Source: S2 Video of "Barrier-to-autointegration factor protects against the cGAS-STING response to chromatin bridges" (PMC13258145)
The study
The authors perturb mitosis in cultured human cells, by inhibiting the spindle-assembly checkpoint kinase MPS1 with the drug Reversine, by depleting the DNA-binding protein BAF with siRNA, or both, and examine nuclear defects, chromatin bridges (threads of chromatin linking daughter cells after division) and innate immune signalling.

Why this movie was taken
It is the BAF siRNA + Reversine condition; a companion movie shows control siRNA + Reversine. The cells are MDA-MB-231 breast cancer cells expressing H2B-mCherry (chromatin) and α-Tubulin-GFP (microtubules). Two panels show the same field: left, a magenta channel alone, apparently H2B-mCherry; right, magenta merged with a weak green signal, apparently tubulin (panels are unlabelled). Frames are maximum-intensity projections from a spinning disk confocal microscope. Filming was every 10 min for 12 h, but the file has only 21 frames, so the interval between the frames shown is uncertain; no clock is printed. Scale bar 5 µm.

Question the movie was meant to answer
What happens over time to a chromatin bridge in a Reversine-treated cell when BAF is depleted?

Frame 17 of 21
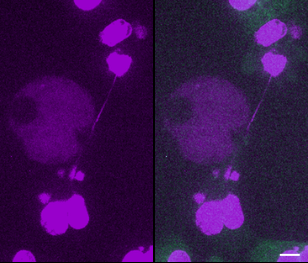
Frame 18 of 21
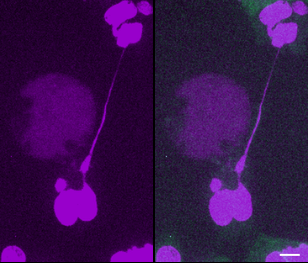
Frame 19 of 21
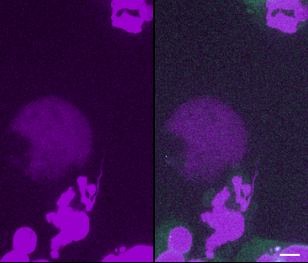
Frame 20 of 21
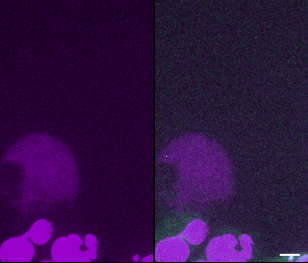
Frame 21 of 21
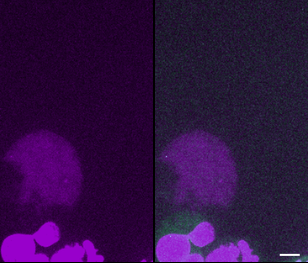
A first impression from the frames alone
Taut bridge becomes a slack free-ended strand as the cell process retracts. Frames: a straight continuous thread is replaced by a wavy strand of about 15 µm fading to a tip, then by no strand; the tubulin-positive process shortens by about 15 µm in the same step, and the daughters separate. Inference: a mechanical break with recoil, followed by withdrawal of the remnant. The order (process retracts and snaps the bridge, or the bridge snaps and the process recoils) is unresolved and matters for cause. A bare DNA link is not excluded.

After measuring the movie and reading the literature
Stretched DNA bridge snaps and its stump retracts
In one filmed pair of cells, within one ten-minute frame, a straight thread of DNA joining the daughters is replaced by a shorter, slightly bent stump on one side while the two cells move apart, which is the bridge break that the authors themselves chose to illustrate.

What cannot be shown comes first. No membrane, actin or sensitive DNA label was filmed, and frames are ten minutes apart, so continuity of bare DNA, force and the order of events are untested. The one available specificity test went against a simple reading. In the control movie S1, a histone strand has an apparent free end in frames 16-21, with its gap at background, yet a strong thread spans that gap at frames 37 and 41. A free histone end alone is therefore not proof of a break.

What is seen, in one bridge of one: in frame 18 a chromatin thread of about 29 µm runs almost straight between the daughters (arc/chord 1.003). In frame 19 a tapering strand of about 14 µm remains on the lower cell, mildly bent (1.022). Its gap to the upper nucleus is near background (39.0 against 38 grey levels), where the same test gives 81.9 on the frame-18 bridge; a weak excess just past the tip allows a faint continuation. By frame 20 no strand is visible. In the same step the tip of the tubulin-containing process drops by about 15 µm, about 10 µm relative to its own nucleus, and the daughters separate by about 9 µm after about 4.5 µm in the step before. A bright neighbour barely moves, so drift is not the cause.

The best reading, at about 72%, is that diverging daughters stretched this bridge until it failed and the lower stump withdrew with its process. Separation and process withdrawal distinguish it from the S1 gap. An intact, histone-poor bridge stays at about 20%: stretching compromises histone reporters, and part of this same bridge is missing in frame 17 and back in frame 18. Whether the retracting cell broke the bridge or the break released the cell is unknown; the process was at full extension in frame 18. The process tip fluctuated earlier too, and nuclear crumpling is not specific. The pattern appears in none of three other movies; the HeLa BAF-depleted bridge vanishes without recoil.

The paper already shows the event. Fig 7A prints frames 18 and 19 as 170 and 180 min with arrows on bridge and remnant, and Fig 7B counts breaks. The text proposes that remnants retract and that bridges are pulled. Force-dependent breakage with taut and slack regions was reported in 2020. What is left is the coincident withdrawal of the tubulin process in a single cell, a minor addition that this movie cannot turn into a cause.

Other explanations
1) Bridge intact but histone-poor beyond the tip: about 20%. For: S1 gap that later filled; H2B is compromised on stretched bridges (PMC7347108); in S2 the lower part of the bridge is missing in frame 17 and continuous in frame 18; weak excess just beyond the frame-19 tip. Against: bending, strand shortening and process withdrawal with simultaneous separation. 2) Focus or projection loss: about 3%. Against: maximum projections, neighbours sharp. 3) Strand misidentified, e.g. a nuclear or retraction fibre of a collapsing lower cell and not the old bridge: about 5%. For: strand runs beside the tubulin body and the nucleus is deformed in frame 19. Against: shape, position and taper fit the frame-18 lower bridge; the authors also label it a remnant. Two initiating causes are compatible with the main reading and untested: nuclease cutting (TREX1/ANKLE1, raised by the authors), and detachment or death of the lower cell, though it persists in frames 20-21.

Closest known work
Nearest: PMC13258145 (source, opened in passages): same event, shown and counted; what is left is only the geometry and the tubulin process withdrawal in one cell. PMC7347108 (Umbreit et al. 2020, opened in passages): bridges stretch as interphase cells migrate, show taut and slack segments, the slack region retracts before breakage and breakage occurs in the taut part; actomyosin contractility required; histone reporters are compromised on stretched bridges. Differs: GFP-BAF reporter, BAF present, and slack before the break. PMC12528419 (EMBO J 2025, opened in passages): nuclei joined by bridges are under tension; broken bridges scored in fixed cells; no recoil in the passages read. PMC8160109 (review, opened in passages): mechanical versus nuclease severing, ends of resolved bridges retracting from the C. elegans midbody. PMC10131833 (ANKLE1; not opened, abstract opening only): nuclease processing.

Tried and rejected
First path-tracing wandered onto the neighbouring disc and gave false sinuosity in frames 6-17; redone in a corridor, where only frames 1, 12, 18 and 19 give clean traces, so waviness is compared only with those. Tubulin thresholding failed in frames 12, 16 and 17 (contaminated noise estimate); replaced by the on-axis profile. Corridor test in a check was inconclusive at frame 16; redone with off-axis nulls in a check. In a check the S1 frame 46, 61 and 70 placements are unusable (off-axis values as high as or near the on-axis value), so the refilled gap rests on frames 37 and 41. A check sampled S1 gaps only (frame 19 slightly above neighbours, frame 22 broad excess). S4 brightened view was saturated; replaced by a background-subtracted view. Nuclear crumpling as a signature of release: rejected, equally low solidity earlier.

